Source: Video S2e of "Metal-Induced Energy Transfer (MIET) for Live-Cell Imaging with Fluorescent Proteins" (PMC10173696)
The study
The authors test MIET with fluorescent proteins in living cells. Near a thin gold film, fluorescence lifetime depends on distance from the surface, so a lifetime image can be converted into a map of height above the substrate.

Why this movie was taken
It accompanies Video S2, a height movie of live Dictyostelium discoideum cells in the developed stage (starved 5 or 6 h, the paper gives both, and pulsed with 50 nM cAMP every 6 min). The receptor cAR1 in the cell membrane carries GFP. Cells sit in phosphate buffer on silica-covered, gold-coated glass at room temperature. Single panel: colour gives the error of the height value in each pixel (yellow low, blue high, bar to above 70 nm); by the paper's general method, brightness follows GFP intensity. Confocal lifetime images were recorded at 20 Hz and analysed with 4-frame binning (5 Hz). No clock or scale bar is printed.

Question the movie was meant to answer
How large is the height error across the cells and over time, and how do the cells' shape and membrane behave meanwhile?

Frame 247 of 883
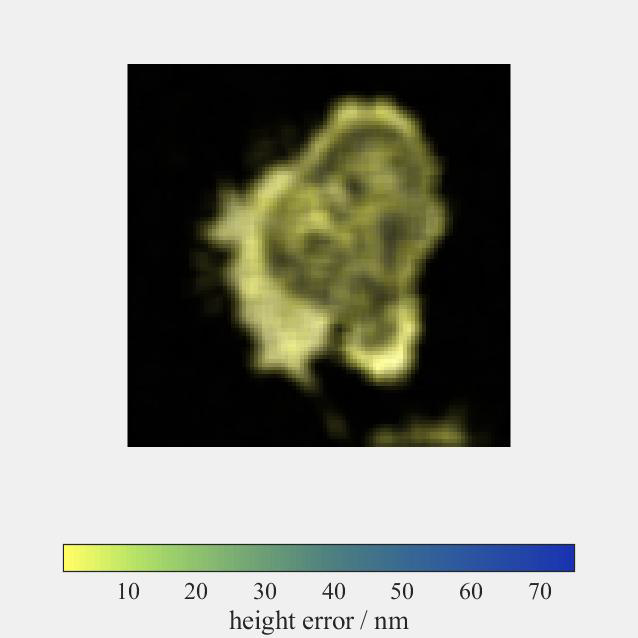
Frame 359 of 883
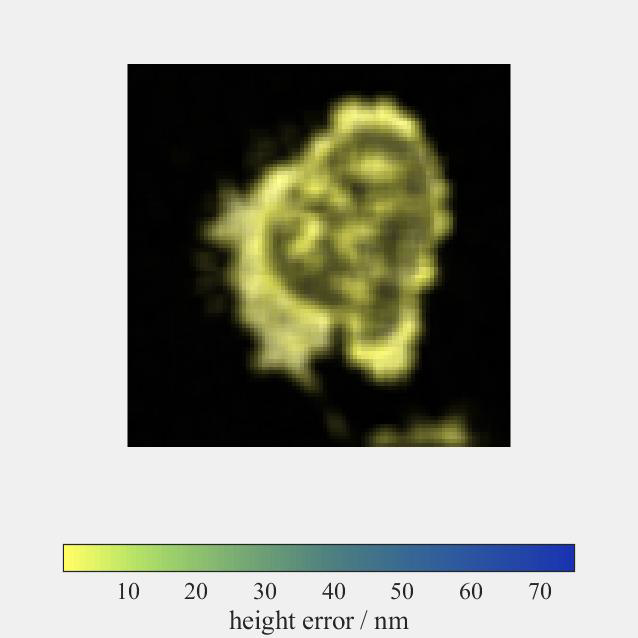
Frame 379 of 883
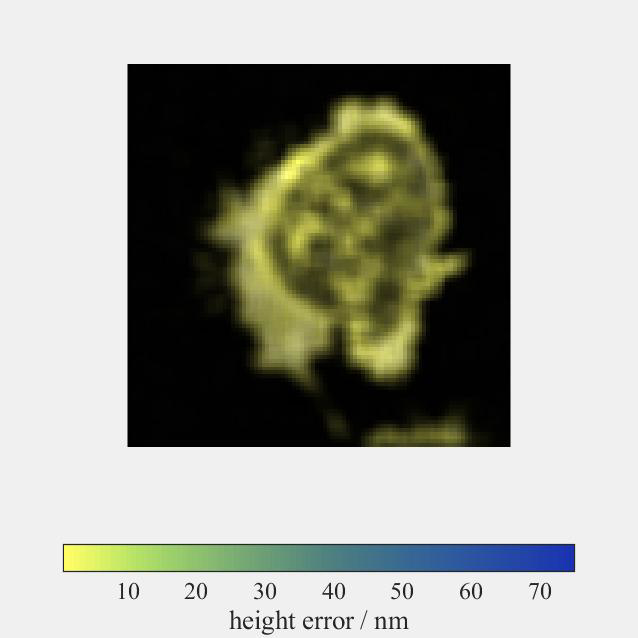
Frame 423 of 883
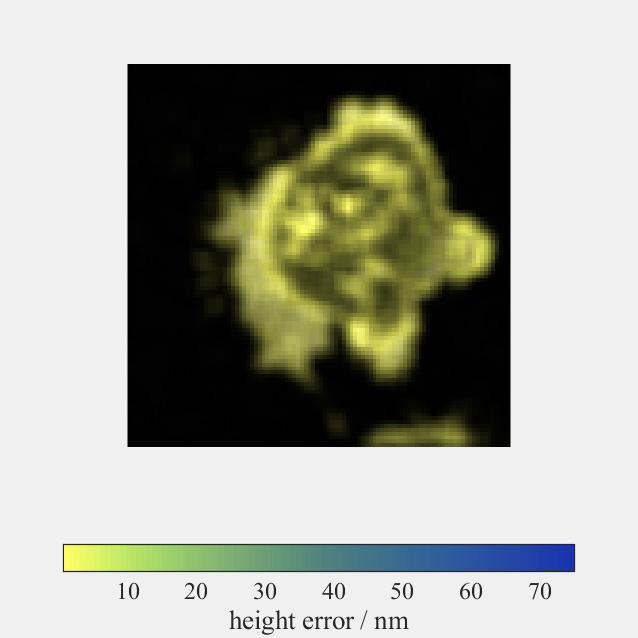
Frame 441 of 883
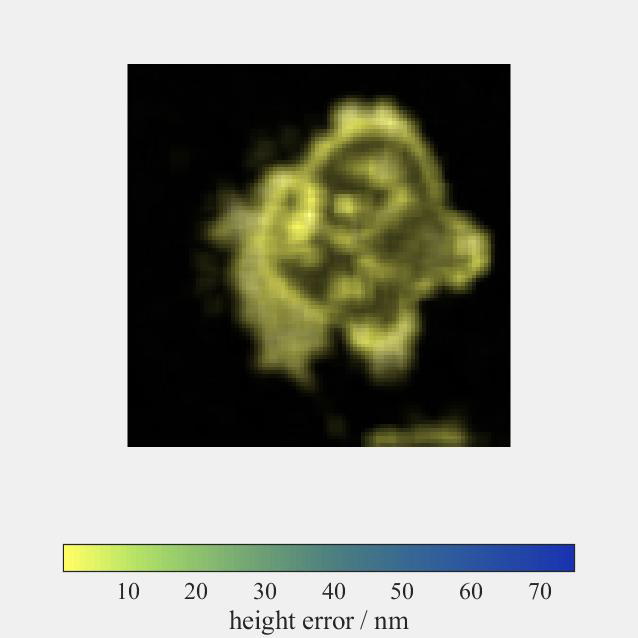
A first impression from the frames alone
The finger seems to pass through a crescent-like state before becoming a faint remnant, so the crescent may be an earlier version of the same process. Seen: the finger starts as a lobe with a dim footprint inside a bright rim (123-197). Its tip then becomes uniformly bright and pale like the crescent (247-353), hollows out (454-513), and fades to a streaky remnant while a smooth new cell edge closes across its base (580 onward). Notes: the remnant and crescent brighten together at the focus jumps and both read low in height. Inference: cytoplasm drains from the lobe, its upper and lower membranes collapse into a thin adherent double sheet, and that sheet then thins or tears. Two stacked membranes would explain why a sheet close to the quenching gold can be brighter than the footprint. The crescent would be an older or larger collapsed lobe rather than a contractile rear. Membrane left behind is known for migrating cells, but a staged collapse of a pseudopod resolved in this way would be worth confirming.

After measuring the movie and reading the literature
Abandoned cell arm brightens, then leaves residue
In one amoeba, both arms that were seen to withdraw first turned bright in a widening band behind a nearly fixed edge, as a thin stuck flap might, and then lost most of that signal and left a faint film; a large crescent beside the same cell also looks like a thin stuck flap, but whether it was once an arm cannot be seen.

The decisive tests of this idea, a cytosolic marker, a z-stack and a two-lifetime fit, cannot be run on this movie. What can be tested is order, place and response to focus, in one developed cell.

Two lobes of this cell were seen to withdraw, and both (2 of 2) first formed a bright band and then left a faint film. Because each frame is rescaled to its brightest pixel, I compared each region with the cell's own footprint. The finger starts about as bright as the footprint, rises to about 2.5 times, and falls to a streaky remainder. The brightening begins near frame 140, not 247; the jump at 247 is a focus change. The band doubles in width, 6 to 13 blocks (roughly 1.4 to 3 um), as its inner border moves inward while its outer border barely moves. From about frame 405 a second front removes most of the signal, again from the tip. The top lobe's left part drops in under a second.

The crescent is best read through three focus jumps. It brightens 1.44-1.66 times relative to the footprint, beyond any of 72 ordinary moments (maximum 1.08). Its height does not change, while the footprint falls 2-4 nm. I infer that the crescent lacks membrane overhead and is thin. Its outline stays largely in place while the cell departs.

Several results count against the full idea. The crescent did not begin low: it read 27.8 nm against 25.5 for the footprint, and the paper's lifetime image agrees. At its brightest the tip reads 27 nm, like a rim, and responds to focus between rim and crescent; only the late remnant matches the crescent. No clean two-to-one step shows two membranes. A bright edge on the right was overrun by the cell instead of becoming residue. So a widened rim or folded membrane remains possible.

The one vegetative cell shows no such sequence by eye (0 of 1). One residue measure agrees, but another did not separate the cells.

The source paper mentions pseudopodia and adhesion; the text and figures I examined, including Figs 2, 3 and S8, plot no withdrawing lobe. The nearest paper I read describes retraction fibres and migrasomes left by Dictyostelium; ultrathin lamellae are also known by citation. What is left is the timed two-front order. I put a thin intermediate flap at 60%, two collapsed membranes at 30%, and a shared origin with the crescent at 20-25%.

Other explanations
1. Ordinary rim retraction: the bright zone is the side wall of the margin, leaving residue. FOR: 27 nm at peak equals other rims (26.7 nm); intermediate focus response; any moving bright rim gives bright-then-dark at a fixed pixel. AGAINST: the inner border moves 11 blocks while the outer moves 4, so the band doubles, and loss is a later event. About 30% as the whole account.
2. Membrane folding or cAR1-GFP crowding as the lobe shrinks. FOR: brightness above 2x. AGAINST: nothing decisive; can coexist with a thin flap. About 35% contribution.
3. Focus/display artefact. FOR: three jumps, per-frame rescaling, bleaching. AGAINST: fronts run between jumps, differ between pixels, survive normalisation. Under 5% for the sequence.
4. Low remnant height is a dim-pixel bias. Equally dim pixels read 22-23.5 nm (bottom cell margin) and about 27 nm (right edge) against 19-20 nm for the remnant, so not dimness alone. But those pixels are blurred mixtures and crescent height drifts down from 27.8 to 22.4 nm, so absolute values are unsafe. The fall of the crescent from above to below the footprint could itself be drift, bleaching or thinning.
5. Crescent is a thick contractile rear: fixed outline and unchanged height on refocus argue against; about 10%. Separate cell beneath: no independent body or movement seen by eye; about 10%.

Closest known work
Nearest opened: PMC12887596 (read), Dictyostelium retraction fibres and migrasomes left on glass, including by aggregating cells. Same: starved cells leave membrane on glass. Differs: fibres and vesicles, no flap stage, no height.
PMC9197732 (opened by keyword): adhesion review whose reference list names Gingell & Vince 1982 on 'Formation of Ultrathin Cytoplasmic Lamellae' in Dictyostelium. Same: thin adherent sheets exist in this organism. Differs: spreading, by title; the 1982 paper itself was not read.
PMC5636814 (opened by keyword): ventral membrane stays still on the substratum as the cell advances. Differs: agar-flattened intact cells.
PMC7377449 (opened by keyword): strain- and marker-dependent adhesion; no residue in the passages returned.
Left as new: the timed order bright widening band, then separate loss front, then film, in withdrawing pseudopods (one cell). Searches found no match, but cover only open PMC titles and abstracts.

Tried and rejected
Absolute photon counts: impossible, every frame is rescaled to its own maximum. Height-error colour as photon proxy: too coarse. Normalising to the bottom cell: rejected, it brightens from 0.25 to about 0.5 as it enters view. Bilayer counting by 2:1 steps: top lobe drops about twofold or more in under 1 s at outer rows, but the finger fades gradually and ratios vary by row. End-of-movie residue comparison with the vegetative cell: did not separate. Cytosol marker, z-stack, two-lifetime test: cannot be run on a rendered movie. First decoding scripts failed (memory; bounds), corrected in a check.

